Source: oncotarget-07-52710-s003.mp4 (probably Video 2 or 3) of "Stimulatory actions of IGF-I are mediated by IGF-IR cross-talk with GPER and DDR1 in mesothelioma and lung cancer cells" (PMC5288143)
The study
The authors treat cultured human IST-MES1 malignant mesothelioma cells and A549 lung cancer cells with the growth factor IGF-I or with type I collagen (COL1), and test the roles of three receptors, IGF-IR, GPER and the collagen receptor DDR1, in the responses.

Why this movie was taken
It belongs to the time-lapse motility assays. The text assigns the videos to IST-MES1 cells; Videos 1-6 concern IGF-I, COL1 and a DDR1 inhibitor, Videos 7-12 receptor knockdown. There is no caption, so this file's exact treatment is unsure (from file order: vehicle, IGF-I, COL1 or an inhibitor condition). Single greyscale transmitted-light panel, no fluorescent marker; the red ellipses are added fixed marks, not explained. Methods state images every 10 min for 8 h, played at 10 frames per second; this file has more distinct frames than that implies, so its total time is unsure. Scale bar 200 µm.

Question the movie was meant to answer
Do the cells move under this condition, and if so how do their positions and shapes change over time, inside and outside the marked areas?

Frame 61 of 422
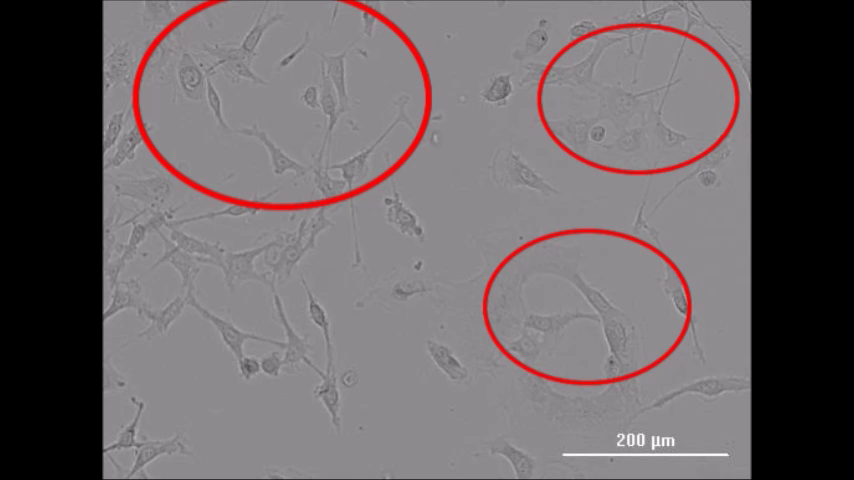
These are probably IST-MES1 mesothelioma cells, a cancer of the mesothelial lining, given type I collagen: the title card before this first image reads COL 1. They are spread sparsely, so each cell can crawl largely on its own. In cells of this kind, actin polymerisation pushes a thin lamella forward, integrins anchor it, and myosin II contraction pulls the body and tail after it. Collagen can act through its receptor DDR1 as well as through integrins; in other cells, collagen-bound DDR1 clusters associate with myosin IIA and strengthen adhesion and traction [PMC7407560]. The experiment asks whether the cells move, and which receptors that depends on; no receptor is visible here.

The culture is subconfluent and the cells are polarised and mesenchymal-looking. Many are spindles or triangles drawn into long, thin processes, some well over 50 µm, that end on bare substrate or touch a neighbour. Such processes could be leading protrusions or tails not yet retracted; one frame cannot tell. On the left, cells form a loose network, whereas the lower-right marked group lies beside a very thin, widely spread lamella. A few compact, rounded cells may be dividing, weakly attached or dying, and one with a knobbly outline may be blebbing. Open space surrounds most cells, so crowding should not prevent movement.

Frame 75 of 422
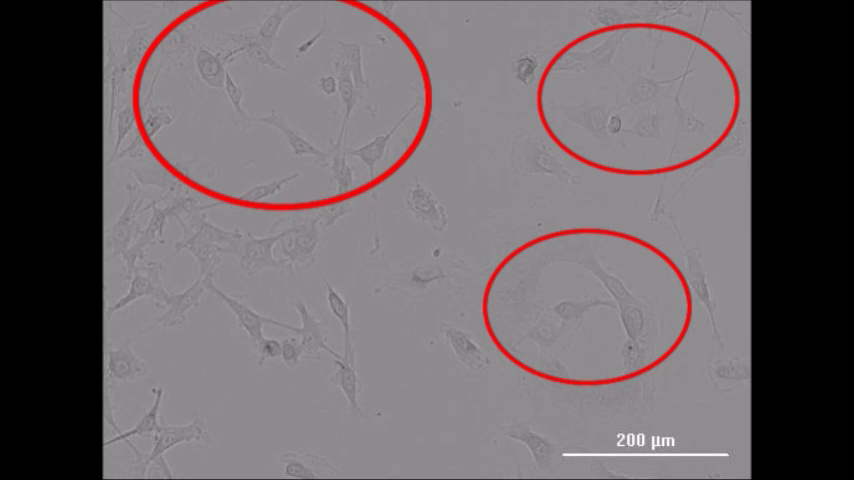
The cells are remodelling their processes more than travelling: nearly the whole field shifts together by about 25 µm, which is stage drift, so positions relative to the fixed ellipses do not measure migration here. Against their neighbours, most cell bodies hold station.

Retraction is the clearest real change. Below the left network, one cell lets go of the cluster above it and shortens its process from roughly 80 to 35 µm, while keeping its contacts on the other sides. Near the right edge, a spindle cell loses its long tail and becomes compact. Both changes are largely complete by frame 70, as expected if adhesions at the tip released and myosin II tension pulled the process in. At least the first process was therefore a releasable contact.

The knobbly cell is now smoother and flatter, which favours reversible blebbing over death. Two small rounded cells vanish, probably because they were weakly attached or floating. Network cells look broader, although softer contrast makes spreading uncertain.

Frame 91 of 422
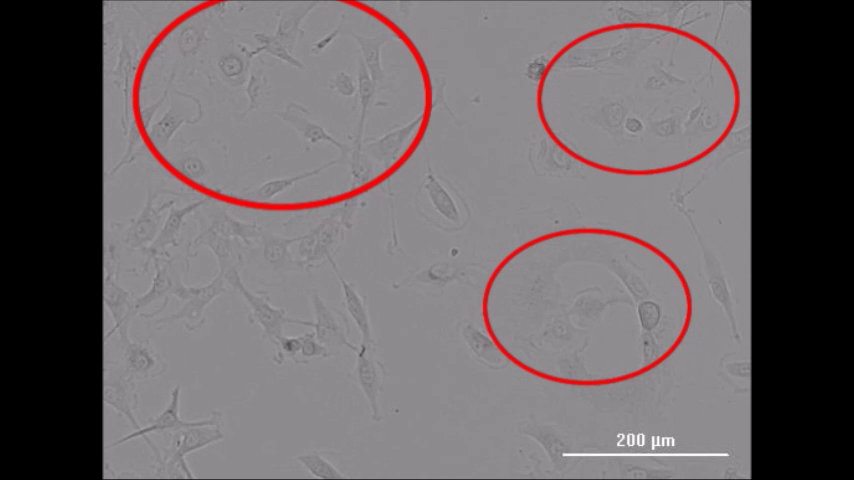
The cells keep breaking and making contacts by remodelling their edges, with little net crawling: the field drifts about another 20 µm, and most bodies keep their places relative to neighbours. In the upper-left marked group, a small spindle cell loses its thin links to the cells on either side by about frame 83 and shortens, while its body stays put. In the upper-right group, cells also lose long processes and become compact. Adhesion release followed by myosin II contraction would explain both.

Protrusion occurs too. Below the left network, a spindle cell roughly doubles its upper process, to about 65 µm, and reaches a network cell. At the edge of the upper-left group, a compact cell opens into a broad, fan-like lamella, probably by branched-actin growth. The ragged cell between the groups becomes a smooth spindle with a thin surrounding lamella, so it is alive and respreading.

In the lower-right group, one cell rounds up and gains a sharper edge; this could be early mitosis or loss of adhesion, and no division is visible yet.

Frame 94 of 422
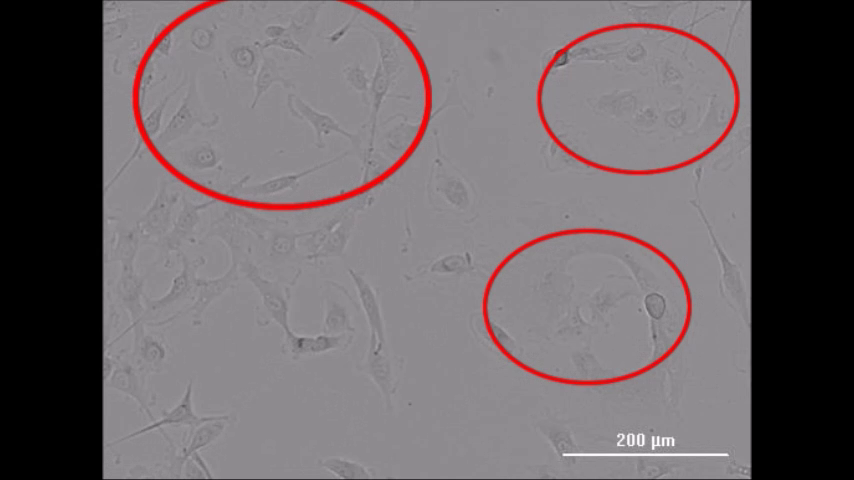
Several cells look more flattened and have fewer long contacts, but all the differences arrive in one step that is far larger than the small steps just before it. Unrelated cells do not normally change together like this, so this image may be out of sequence, and it cannot give the speed or order of the events.

Below the left network, two rounded neighbours become an elongated, flatter strip. They could be daughter cells respreading, but no division was seen here. Beside the upper-right group, a dark knobbly cell lies against the adjacent spindle as a smoother wedge, and a small round cell within the group flattens. New integrin adhesions and actin-driven spreading probably underlie these changes.

The spindle that had reached the left network ends short of it here, and the thin bridge between two nearby cells is missing. If the state holds, these contacts were temporary, released by failure of the tip adhesion and pulled in by myosin II tension.

The rounded lower-right cell stays round and undivided. After allowing for roughly 20 µm of shared drift, the bodies keep their places, so the difference lies in shape and contact rather than travel.

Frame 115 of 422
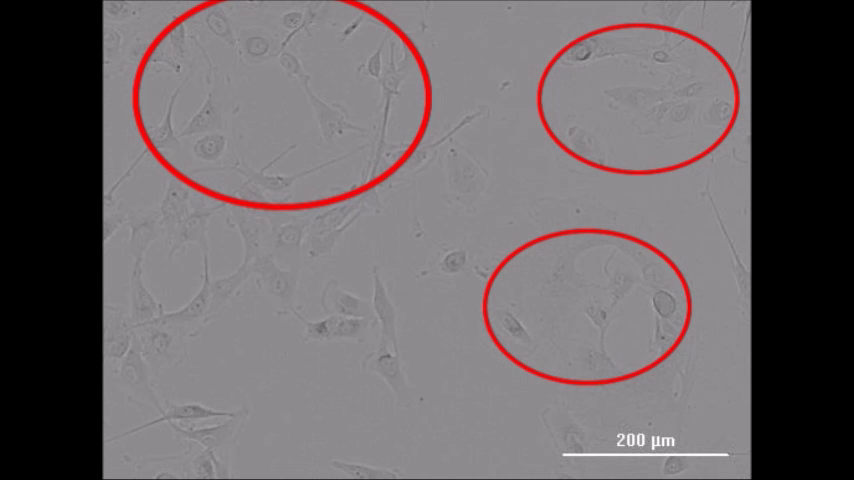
The cells are flattening and letting go of contacts, but a few images here are out of sequence and must be set aside. Frames 96 to 106 and 111 run on smoothly from 91, and 113 matches 94, whereas 108 and 115 show unrelated cells all far ahead at once. Living cells would not advance and reverse in unison, so those two are displaced images.

In the images that run in order, the two rounded neighbours below the left network flatten together into a strip by 106. The nearby spindle still touches the network at 106; by 113 it ends short of it, and the thin bridge between its neighbours is gone. These contacts therefore give way after the cells have begun to spread, as expected if tip adhesions yield under myosin II tension. The ragged cell between the marked groups broadens inside its lamella. The rounded lower-right cell remains round and undivided, and bodies stay in place apart from about 15–20 µm of shared drift.

Frame 115 itself shows the left network open, with cells stretched into thin, curved borders around the gap, a straight process nearly 100 µm long on a cell beside the upper-left group, and the oval cell near the lower-right group compact and tailless. These shapes are real, but when they were reached cannot be read from this stretch.

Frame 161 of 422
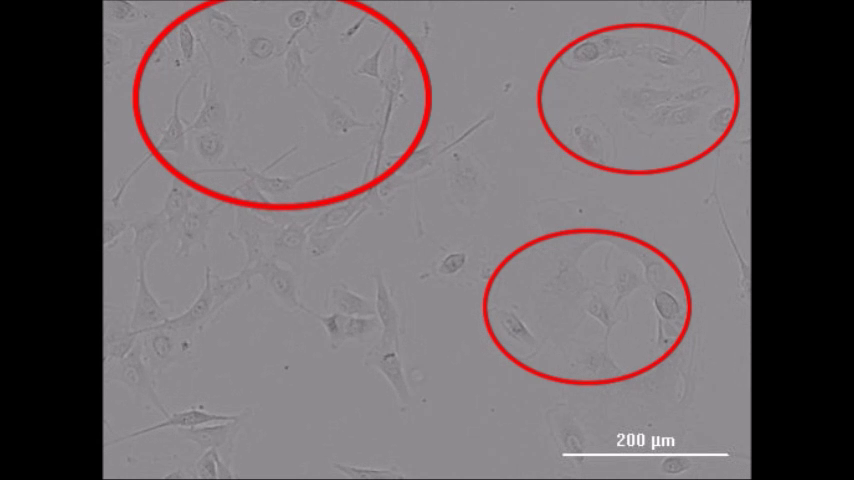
The cells are respreading and rearranging contacts, still with little net crawling. Frame 115 was another image-order jump: its state recurs near frame 153, after a steady progression from an earlier state, so order now looks reliable from about 123 onward.

In the left network, the cell bordering the open gap keeps its body in place while its upper process thins to a thread by 153, then shortens by 161. Loss of tip adhesion followed by elastic and myosin II recoil would explain this. The link from a neighbouring network cell to the paired cells below persists throughout, so contact loss is selective. The pair itself changes from a narrow strip to a broader cluster with the flat cell above.

In the upper-right group, the dark knobbly cell smooths by about 146 and then flattens; its rounded companion lengthens into a spindle. Renewed integrin anchorage and actin-driven spreading are the likely causes, and both cells are evidently viable. The rounded lower-right cell becomes more oval but still does not divide.

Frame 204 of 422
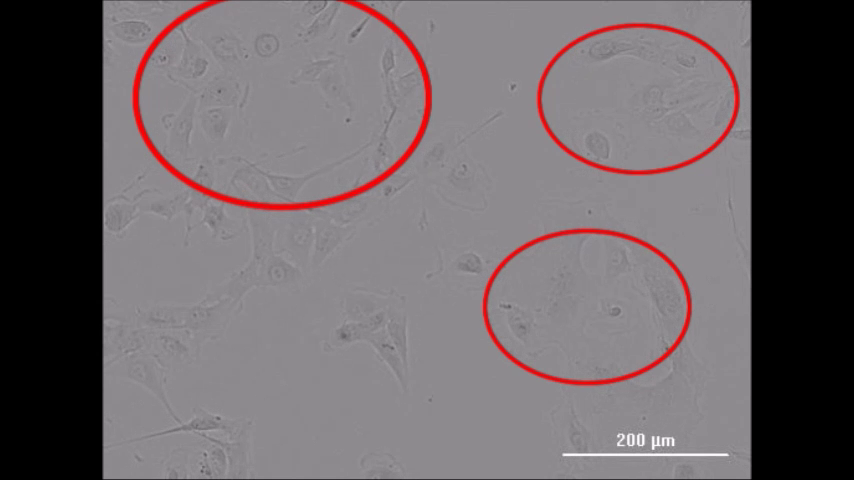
The cells trade long tethers for broader, flatter attachment, and one now clearly crawls. In the upper-left group, the spindle held between two neighbours draws in its processes from 161, and its body moves about 40 µm toward the upper neighbour by 197–204, broadening as it meets it. Its trailing process points back the way it came, consistent with traction at the front and late release behind.

The left network's link to the paired cells, which I called selectively retained, is gone by frame 168. Its network cell then broadens into a polygon while keeping contact with cells above and to the left, so tension has probably shifted to those contacts. The pair and the neighbouring spindle gather into a compact cluster. At the lower edge of the upper-left group, another cell extends a process to about 110 µm, meeting the spindle alongside.

In the lower-right group, the rounded cell flattens progressively without dividing, so temporary rounding and respreading fits better than mitosis. The central cell does the opposite: it loses its thin links by about 190 and shrinks to a small, dark body within a faint spread area, which could be contraction or early damage. The oval cell left of this group gains perhaps 10 µm toward it beyond drift, with a tail trailing behind, consistent with slow crawling.

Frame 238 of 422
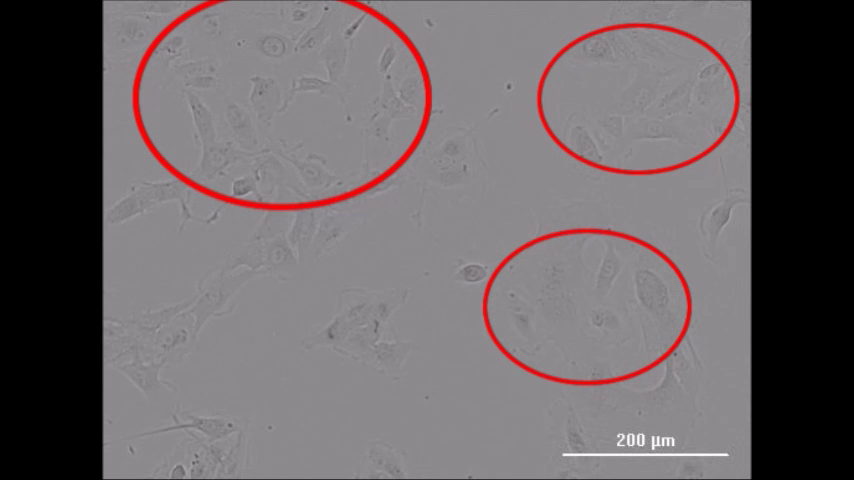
Crawling now involves several cells: the debris and the lower-left spindle shift by only a few micrometres, while some bodies move 30–50 µm. In the upper-left group, two neighbouring cells elongate and advance together toward the group's interior. The cell with the roughly 110 µm process loses its distal contact by frame 210. Its process then shortens while its body moves about 30 µm the same way, which suggests a leading protrusion whose remaining adhesions gave traction.

Below that group, an angular cell travels about 50 µm, draws out a thin tail by 232, and is compact by 238 with the strand left behind. Rear adhesion release and myosin II contraction would explain this. At the right edge, a spindle body enters from 221 onward, near where only a thin process had been.

The central lower-right cell flattens, contracts again near 221–227, then broadens, making reversible contraction likelier than damage. No division is clear.

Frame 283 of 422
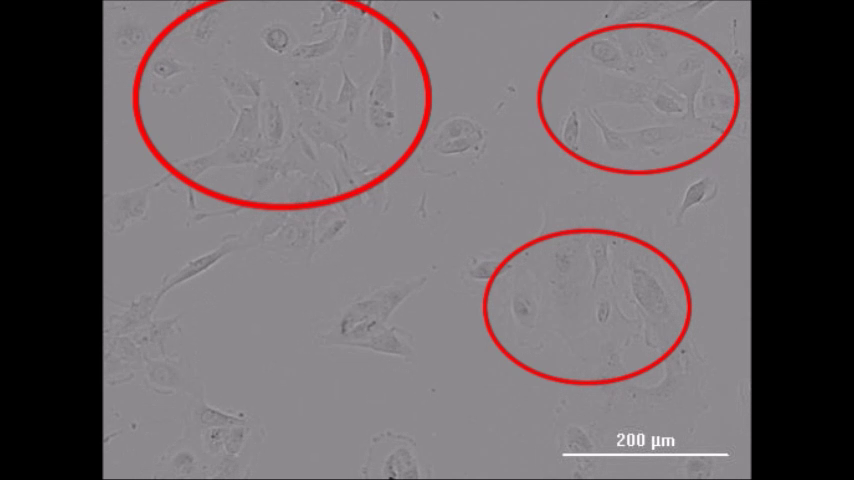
The cells are switching between rounded, contracted states and spread, polarised ones, and some relocate as they repolarise. In the upper-left group, a stretched cell pulls in its processes and rounds by frame 245, then re-extends along a different axis by 261–283. Its body ends roughly 30 µm away after allowing for about 13 µm of shared drift. Cortical myosin II contraction followed by new actin protrusion would explain this reset. Nearby, a dark compact cell unfolds from 245 and flattens between its neighbours, so it is viable.

The right-edge spindle crawls inward by nearly 40 µm, shortening its processes but keeping a tail behind. At the left network, the connecting cell narrows progressively into a dense spindle about 100 µm long; tension along its remaining contacts probably aligned it. The small central cluster stays together while extending a long process outward. The lower-left spindle loses its thin tail between 253 and 261, probably through adhesion release.

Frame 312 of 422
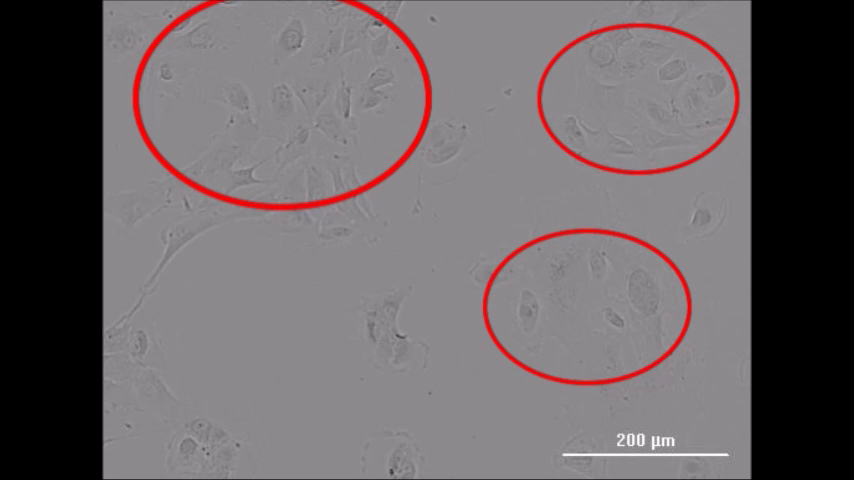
The cells are switching direction by trading polarised tails for spread edges, and crawling continues beyond the small shared drift. Beside the left network, the dense connecting cell reopens into a broad wedge; its body moves roughly 45 µm toward the upper-left group, mostly by frame 302. A thin process still joins it to the network, whose near edge has drawn back. The lasting contact has therefore been stretched, probably because traction at the wide front outpaced rear release.

The right-edge spindle does the reverse: it drops its tail by about 293, becomes compact, and later sits within a thin, rounded lamella. Adhesion release, contraction and then actin-driven respreading would fit this loss of polarity. The central cluster withdraws the long process noted earlier, so that protrusion did not become a stable lead.

In the upper-left group, the round cell flattens into a teardrop by 302 without dividing, while a neighbour contracts into a small body with thin, branching links.

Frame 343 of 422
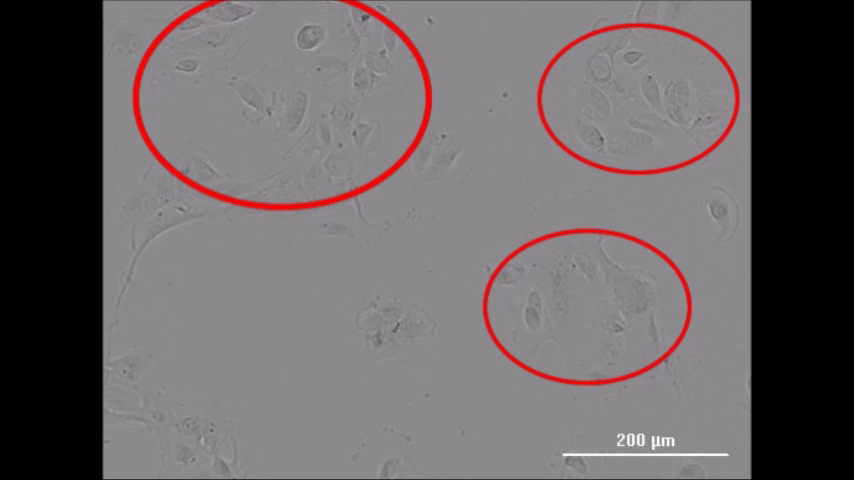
The cells are turning protrusion into separation and travel. In the upper-left group, two overlapping cells that looked like one tailed cell stretch apart by frame 322, stay joined by a narrow neck at 324–327, and are clear of each other by 333. The lower one ends about 85 µm from its partner. Two bodies could already be told apart at 300–312 and no mitotic rounding is seen, so this is cells crawling apart and losing a contact, not a division. Below them, the dark, branched cell flattens into a faint sheet by 333.

The right-edge cell moves roughly 25–30 µm back outward with a crescent lamella in front, so the round lamella I read as lost polarity was probably a step in repolarising. The oval cell beside the lower-right group advances about 35 µm into it, mostly by 322.

The connecting cell keeps its broad wedge while its process to the left network thins to a thread. The central cluster pulls in an upward process and respreads as a rosette, again without leaving its place.

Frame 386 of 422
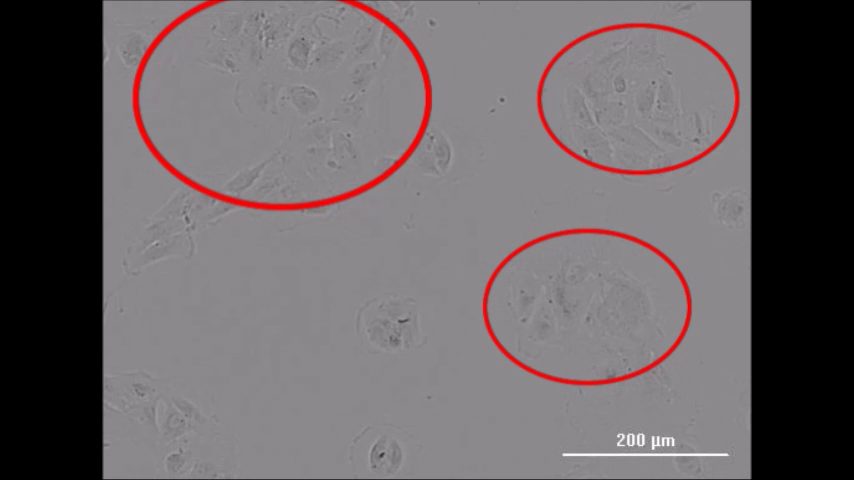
The cells are releasing long tethers and putting broad lamellae in their place, mostly without travelling far. The connecting cell is cut off from the left network: the far part of its thread still runs to the network cells at frame 365 and is missing at 367. A shorter strand stays fixed by its tip to the substrate and thins to a faint branched line by 386. Meanwhile the cell spreads wide, smooth lamellae on the side it pulled from. Loss of the distal adhesion probably relaxed tension there and let branched-actin growth spread the edge.

In the upper-left group, the upper of the two separated cells stretches into several corners by 357, becomes a concave arc at 365, then collapses into a flat fan facing open space, while the cell beside it shortens and rounds without dividing. Below them, a small cell crawls about 25–30 µm into the group after 365.

The right-edge cell loses its crescent lamella by about 365 and becomes irregular, so that repolarisation did not last. The central cluster smooths into a disc with a shared rim, still in place. Softer late contrast makes flattening in the lower-right group uncertain.

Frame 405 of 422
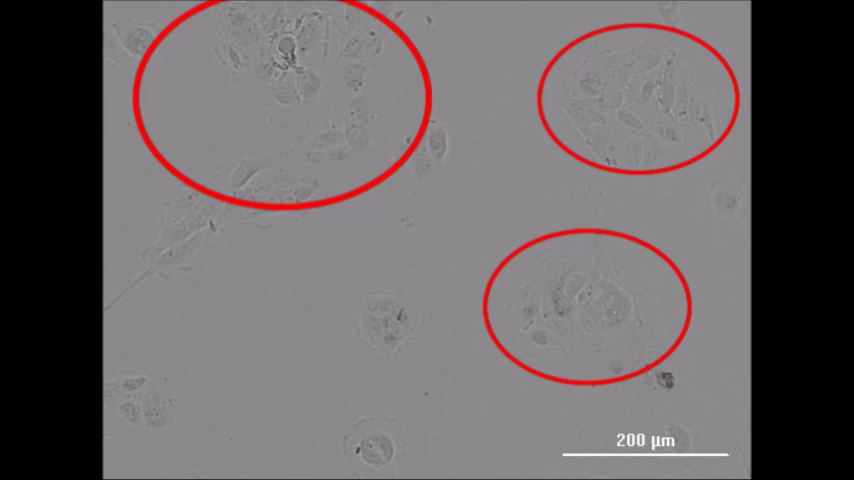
The cells are repolarising and contracting, but the order breaks again: frames 396–402 return most of the field to a state between 384 and 386, and 403–405 continue from 395. I therefore read 386–395 and then 403–405 as the forward sequence; the step from 386 to 389 is itself abrupt, so speeds there are unsure.

The formerly connecting cell draws in its broad lamella by 389–395 and becomes a narrow spindle. The faint strand that had survived on its old side is now a distinct tail about 70 µm long, and the body lies roughly 20–25 µm farther from the left network, along the lower border of the upper-left group. Traction from the opposite side probably stretched the still-anchored strand into this tail.

In the upper-left group, the fan-shaped cell closes on its rounded neighbour. Above them, where a ragged cell and a rounded cell lay at 386, a dense body with irregular strands is present from 389 through 405. Myosin II contraction, retraction fibres or injury could explain it; no division is seen. Another dense, knobbly body appears beside the lower-right group only in the last image, so it may be loose rather than a cell changing there. The right-edge cell flattens into a smooth disc, suggesting respreading.

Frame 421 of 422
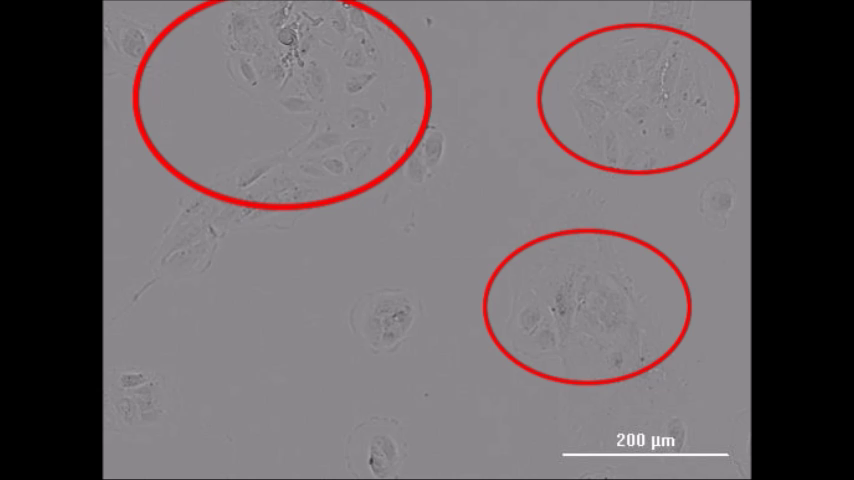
Several cells are shortening their rears, and this last stretch reads in steady order with almost no drift. The formerly connecting cell shows it best: the thick part of its tail draws back about 35 µm, leaving only a faint strand on the substrate, while its body broadens and shifts perhaps 10–15 µm along the lower border of the upper-left group, away from the old network. Rear adhesion release and myosin II contraction behind a leading edge held by the substrate would explain this; the faint strand is probably a retraction fibre.

In the upper-left group, two adjacent cells elongate and separate, one moving about 15–20 µm into the open space. Cells along that space's lower border remain joined at 421 by a thin process roughly 100 µm long. The dense cell keeps irregular strands and does not divide, so its condition remains uncertain.

The central cluster becomes oval within a broad lamella but stays in place. The knobbly body beside the lower-right group is gone by 408, so it was probably loose or floating rather than a cell contracting or entering mitosis there.

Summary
These probable IST-MES1 mesothelioma cells, treated with type I collagen according to the title card, crawl slowly and reshape constantly. Actin-driven protrusion, integrin anchorage, rear release and myosin II contraction are the likely machinery; none is labelled here. Times are movie frames, because real time is unsure. A few images are out of sequence: 94, 108 and 115 show later states early, and 396–402 belong just before 386.

Early on (61–118), spindle cells joined by long, thin processes mostly remodel in place. From about 118 to 204 they drop tethers, the left network opens, and rounded cells respread without visible division; one spindle crawls about 40 µm at 161–204. From then on several bodies travel, 20–50 µm per stretch beyond stage drift, often by extending, losing a rear contact and contracting. Polarity is unstable: by 312 the right-edge cell goes from spindle to rounded lamella, then gains a crescent front (343) and ends as a disc (421). The connecting cell becomes a wedge, is cut off from the left network between 365 and 367, and narrows around a surviving strand by 395, which it then withdraws by 421. By 421 many cells sit in flatter, compact groups separated by bare substrate.

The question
Yes, the cells move with COL1. Displacement against neighbours and debris is clearest at 161–238, 261–283, 302–343 and, more modestly, 405–421. Shape changes are plain: long spindles at 61 give way to broader, grouped cells by 238–421. Movement occurs inside and outside the ellipses. The upper-left group loses cells from one side and gathers on the other; the upper-right and lower-right groups become flatter and more crowded, although drift carries cells across these fixed marks early on. The central cluster barely travels.

The vehicle film, with the same number of images (148 against 147), supports an effect. There, well-tracked cells stay within about 20 µm of their places over its last three-quarters, and the one clear longer shift is a spindle recoiling after its tether broke. The cell pattern also persists better: ten images apart, drift-corrected similarity is about 0.45 with vehicle and 0.12 here. In the film of COL1 plus a DDR1 inhibitor the cells hold their places, but it has only 38 images, and in the first 38 images here bodies also move little. It therefore cannot show that DDR1 is needed. One field each, unequal cell density and an unsure image interval keep this suggestive, and no speed can be given.

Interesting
Tethered spindles become compact islands (61, 238, 421). Cell–cell adhesion may be rising, or the cells may be settling after plating; the vehicle field shows no such gathering, but its cells are sparser. I am confident of the shift in shape, not its cause. Staining cadherins and vimentin over time, at matched density with and without COL1 and with cadherin blockade, would test this.

The central cluster pulls in its corners and acquires a continuous rim while staying in place (238, 343, 421). Its cells may share balanced traction, or it may include a multinucleate cell. The change is clear, but the membrane boundaries are not. Membrane and nuclear labels with traction-force microscopy would distinguish these.

A dense cell with irregular strands appears late in the upper-left group, and a beaded line crosses the upper-right group (421). These could be retraction fibres, ruffling borders, injury or debris; my confidence is low. Longer imaging with a caspase reporter, a membrane-integrity dye and an actin label would help, and myosin II inhibition would test whether contraction makes the strands.

